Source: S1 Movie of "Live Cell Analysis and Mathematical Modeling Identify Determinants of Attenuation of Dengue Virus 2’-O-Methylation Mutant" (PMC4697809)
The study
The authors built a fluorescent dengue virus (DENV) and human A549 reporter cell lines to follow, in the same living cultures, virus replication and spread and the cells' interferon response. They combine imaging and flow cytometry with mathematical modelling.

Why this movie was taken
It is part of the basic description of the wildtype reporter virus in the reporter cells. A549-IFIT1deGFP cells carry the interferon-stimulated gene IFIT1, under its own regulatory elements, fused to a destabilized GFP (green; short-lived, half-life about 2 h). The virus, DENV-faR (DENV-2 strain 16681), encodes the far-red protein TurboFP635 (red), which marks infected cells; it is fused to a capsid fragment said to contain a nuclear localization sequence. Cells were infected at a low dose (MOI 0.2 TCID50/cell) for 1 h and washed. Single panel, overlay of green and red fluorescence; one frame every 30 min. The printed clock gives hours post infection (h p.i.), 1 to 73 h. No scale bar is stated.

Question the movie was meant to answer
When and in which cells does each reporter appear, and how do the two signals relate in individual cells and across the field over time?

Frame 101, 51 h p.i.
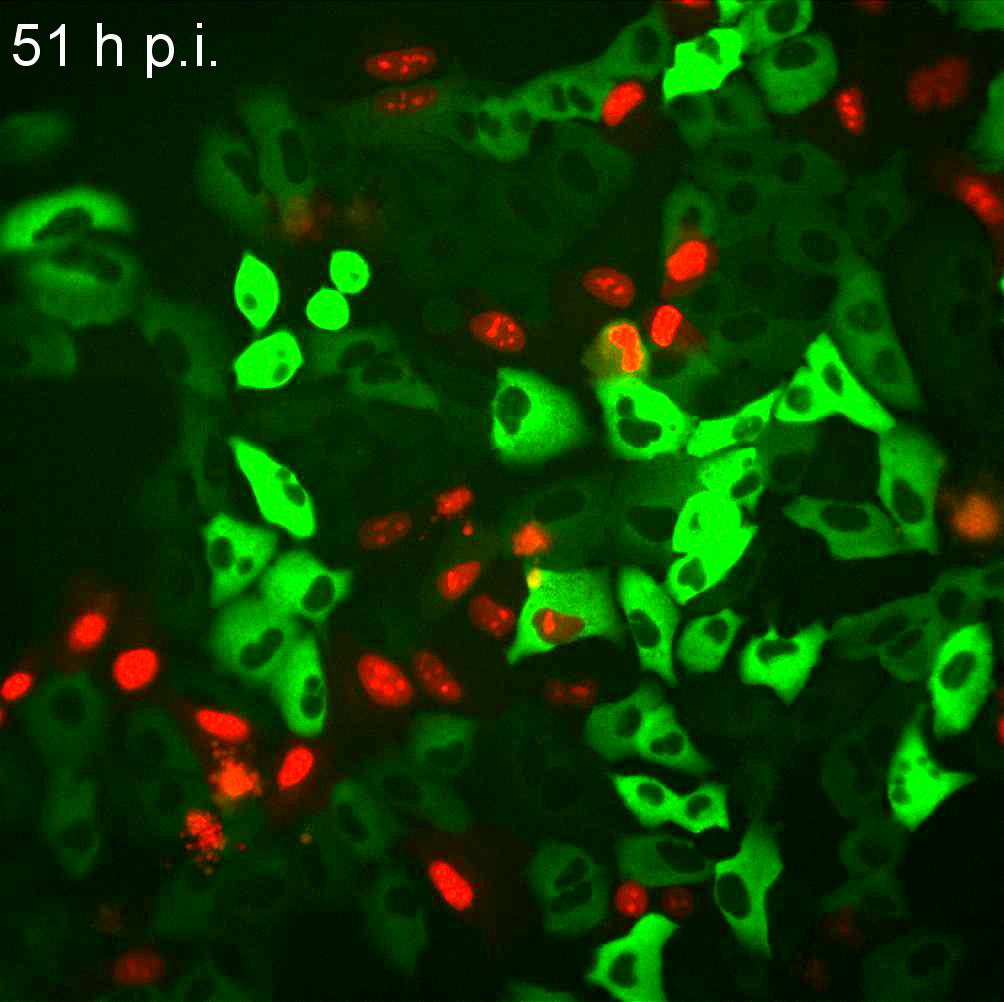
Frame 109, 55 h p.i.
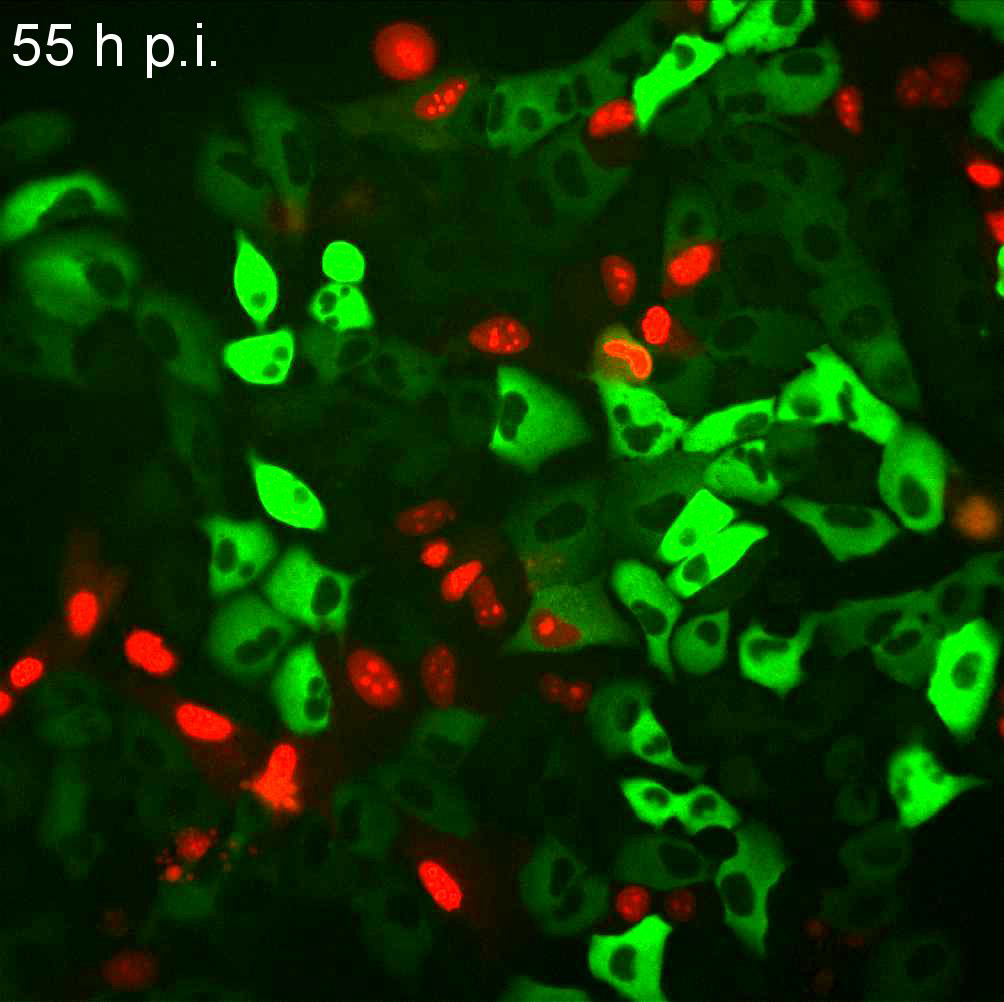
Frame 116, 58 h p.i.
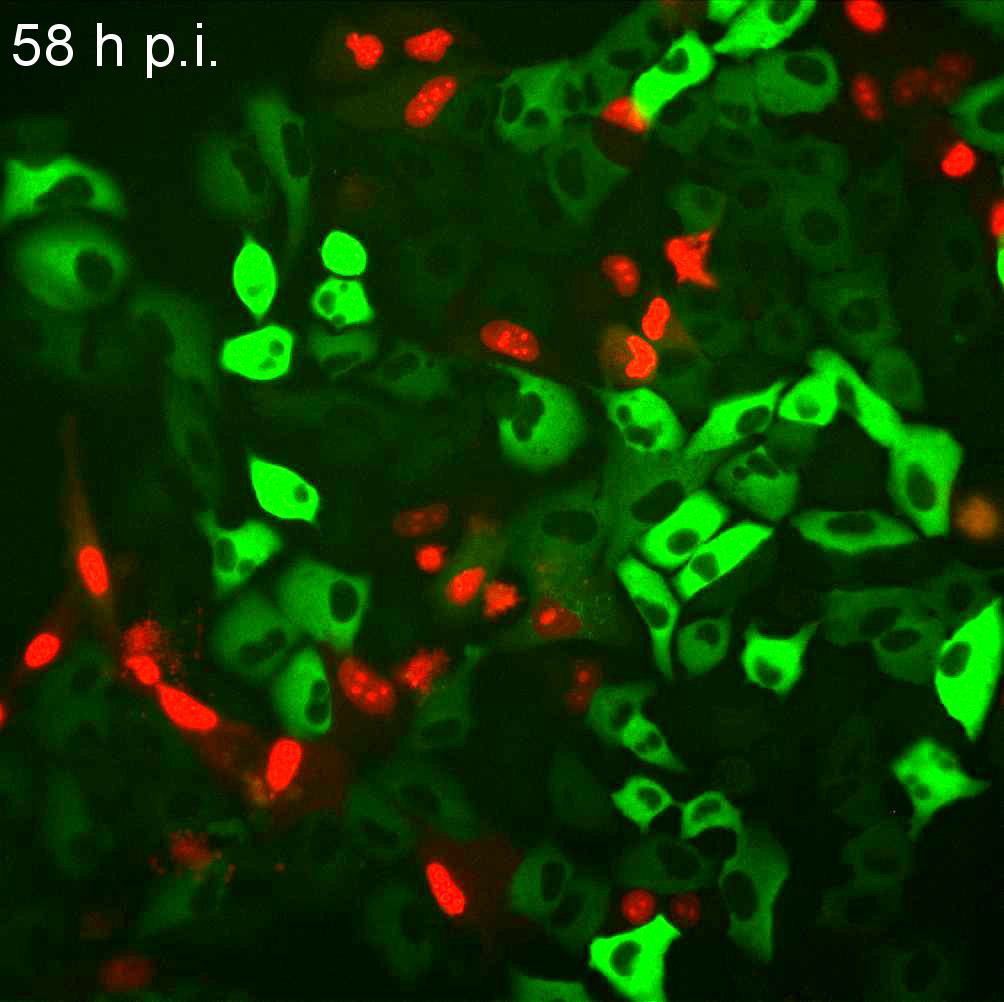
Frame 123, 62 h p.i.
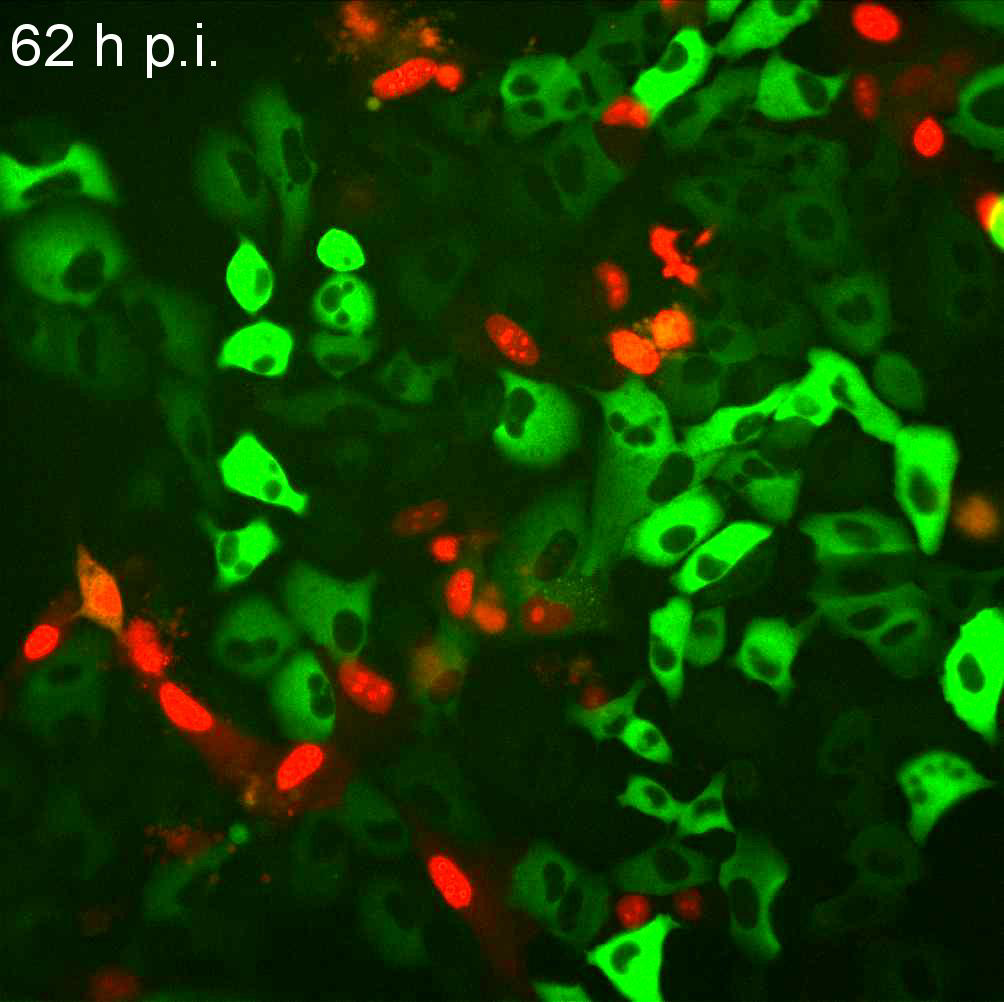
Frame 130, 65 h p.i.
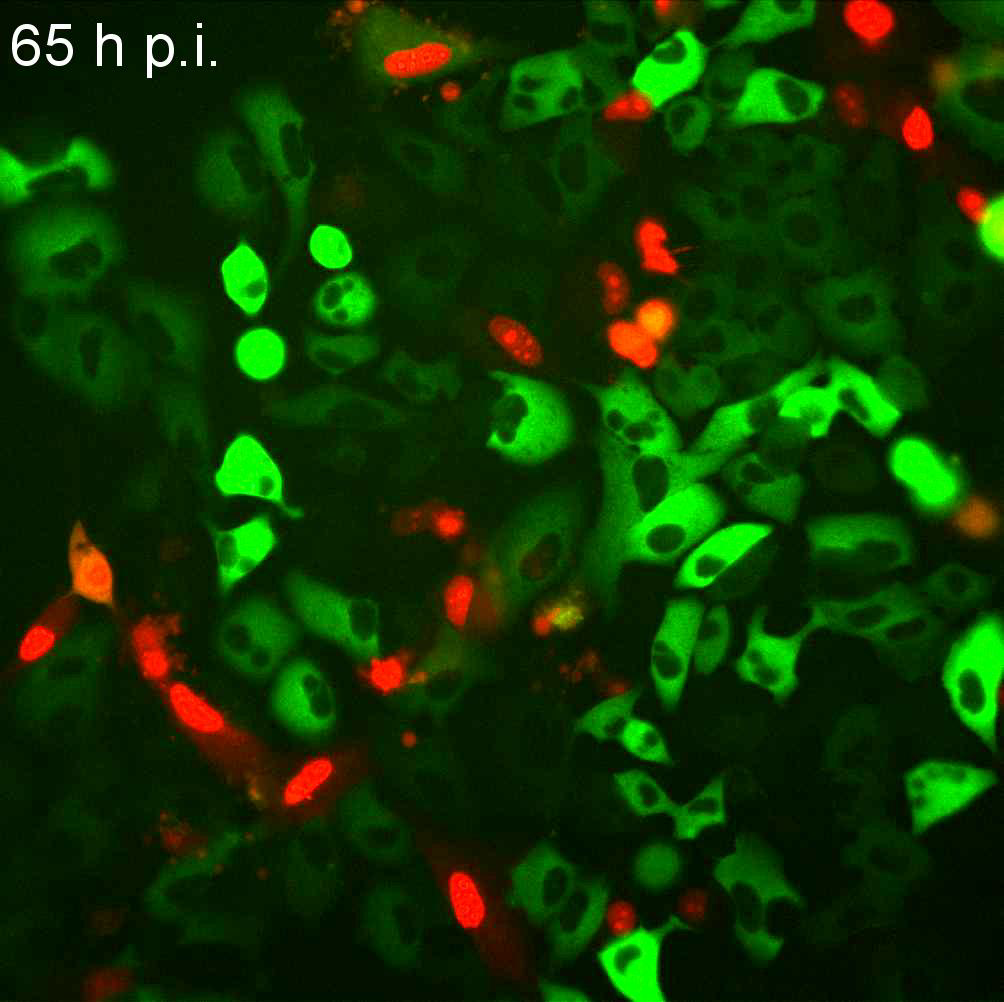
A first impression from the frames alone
Infected cell loses its IFIT1-deGFP about ten hours before it collapses, while TurboFP635 and its neighbours hold steady. Seen: deGFP appears around a TurboFP635 nucleus at about 43 h, rises to about 51 h and falls to roughly half by 54 h. Nearby responders stay bright and the nuclear TurboFP635 holds. The cell becomes speckled and collapses by 64 h. Two other infected cells show weaker deGFP losses. Known: the reporter half-life is about 2 h, so a fall of this size means synthesis slowed strongly. Inference: this is a cell-intrinsic change (delayed viral antagonism, PKR-type translational arrest or early commitment to death) rather than interferon withdrawal. Flattening of the cell could add dilution. TurboFP635 is stable and would not reveal a translation block, so the two causes cannot be separated here.

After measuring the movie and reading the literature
Infected cell briefly responds, then stops, before dying
In one clearly measurable dengue-infected cell, an interferon-response marker rose for about seven hours and then disappeared almost as fast as it decays when protein synthesis is blocked, some ten hours before the cell died; the cause was not tested.

The cause of this event is untested: the movie has no translation, mRNA or death readout, and no second movie could serve as a replicate. What can be checked is the loss itself, and it is real.

In the central infected cell, viral red appears at about 41 h and IFIT1-deGFP about 1.5-2 h later. Integrated green peaks at 49.5 h, is near half at 54 h and reaches a floor by 57.5 h, while cell area hardly changes up to 56 h. So this is loss, not spreading. The cell collapses at about 64 h.

Two details need correcting. Neighbours are not uniformly steady: over the same 7.5 h, 14 usable uninfected responders range from 0.57 to 1.67 of their starting level, and the infected cell, at 0.25, is below all 14. That window was set by the infected cell's own peak; over longer windows some uninfected cells fall to 0.40-0.52. And TurboFP635 does not simply hold: it climbs until about 52 h, then stops, with later wandering that partly follows whole-frame brightness.

The green half-life, 1.8-3.2 h, is close to the ~2 h measured by the authors with cycloheximide. I infer that deGFP synthesis nearly ceased at 50-52 h. The best account, about 50%, is the known shut-off of host expression in dengue-infected cells, with viral translation spared or late PKR-dependent arrest. Selective loss of IFIT1 transcription remains possible. RNase L is less certain, because host cytokine mRNAs are reported to escape its decay.

The strongest alternative is in the source paper: uninfected cells under constant interferon show large waves of the same reporter, one falling nearly tenfold in about ten hours. Of five red cells with some green, two show a clear rise and fall before death, one a weaker and overlapped one, and two do not. Green peaked before red stopped rising in both cells where this could be followed; in one of them red never plateaued in view. Infected cells without green also plateau in red and some remain 14-36 h, so the plateau does not signal death. A dying neighbour's fragment meets the target just as green peaks, a coincidence I could not test.

The paper marks double-positive cells and plots onsets, but in what I read never their loss of signal. What is left as new is a live time course in very few cells of a phenomenon already known from fixed cells.

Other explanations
(1) Ordinary self-limiting pulse of the IFIT1 reporter unrelated to infection, ~25%. For: uninfected cells under constant IFN wax and wane; the red trace at 100 IU/ml in Fig 3C falls ~0.9 log10 between ~10 and 20 h; here L falls to 0.40 over 14 h. Against: 0 of 14 fall as far in the matched window.
(2) Selective end of IFIT1 transcription (STAT2 or IRF3 antagonism) with mRNA decay, ~17%. For: green falls while red still rises (2 of 2 cells); the paper invokes a JAK-STAT block. Against: a near-cycloheximide rate needs short-lived mRNA, and in the target red stops too.
(3) Early death programme, or a response to contact with a dying infected neighbour, ~5%. For: a neighbour collapses at frames 94-95 and a fragment enters or overlies the target from frame 97, just as green peaks. Against: 14 h to collapse; one coincidence.
(4) Spreading, focus, bleaching, display or saturation artefact, ~3%: integrated signal falls, area stable, neighbours diverge.
(5) Interferon withdrawal: unlikely and included in (1); neighbours N and O rise.

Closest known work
NEAREST: PMC5225315 (opened, passages). DENV represses host translation in Huh7 and A549, also in single fixed Huh7 cells by puromycin, while viral genome translation persists; independent of eIF2alpha phosphorylation. Left as new: only the live time course of an interferon-response reporter inside an infected cell.
PMC10653888 (opened, passages): late, PKR-dependent translation arrest in DENV4-infected A549; fixed cells, other serotype.
PMC8177694 (opened, passages): DENV2-infected A549 often activate RNase L, GAPDH mRNA decays, viral mRNA escapes; one time point. It also says host cytokine mRNAs largely escape that decay, which weakens RNase L as the cause if IFIT1 mRNA behaves likewise.
PMC3610674 (not opened; abstract): NS5/UBR4 degrade STAT2.
PMC11251458 (not opened; abstract): RNase L limits translation of IFIT mRNAs.
PMC4697809 (source, opened): same cells, onset only.

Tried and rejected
Spreading/dilution: rejected by integrated signal and stable area. Field-wide dimming: rejected, responders diverge. Full-field search: 41 red tracks, only the target has a strong ring-green that falls; the ring measure misses off-centre cytoplasm, so four candidates were viewed and re-measured. Red plateau as a sign of imminent death: rejected. Mx1 movie as replication: overlaps, not testable. Peak at 51 h: corrected to 49.5 h. Not done: each uninfected cell's own steepest 7.5 h fall, and integrated (rather than percentile) signal for the comparison cells.

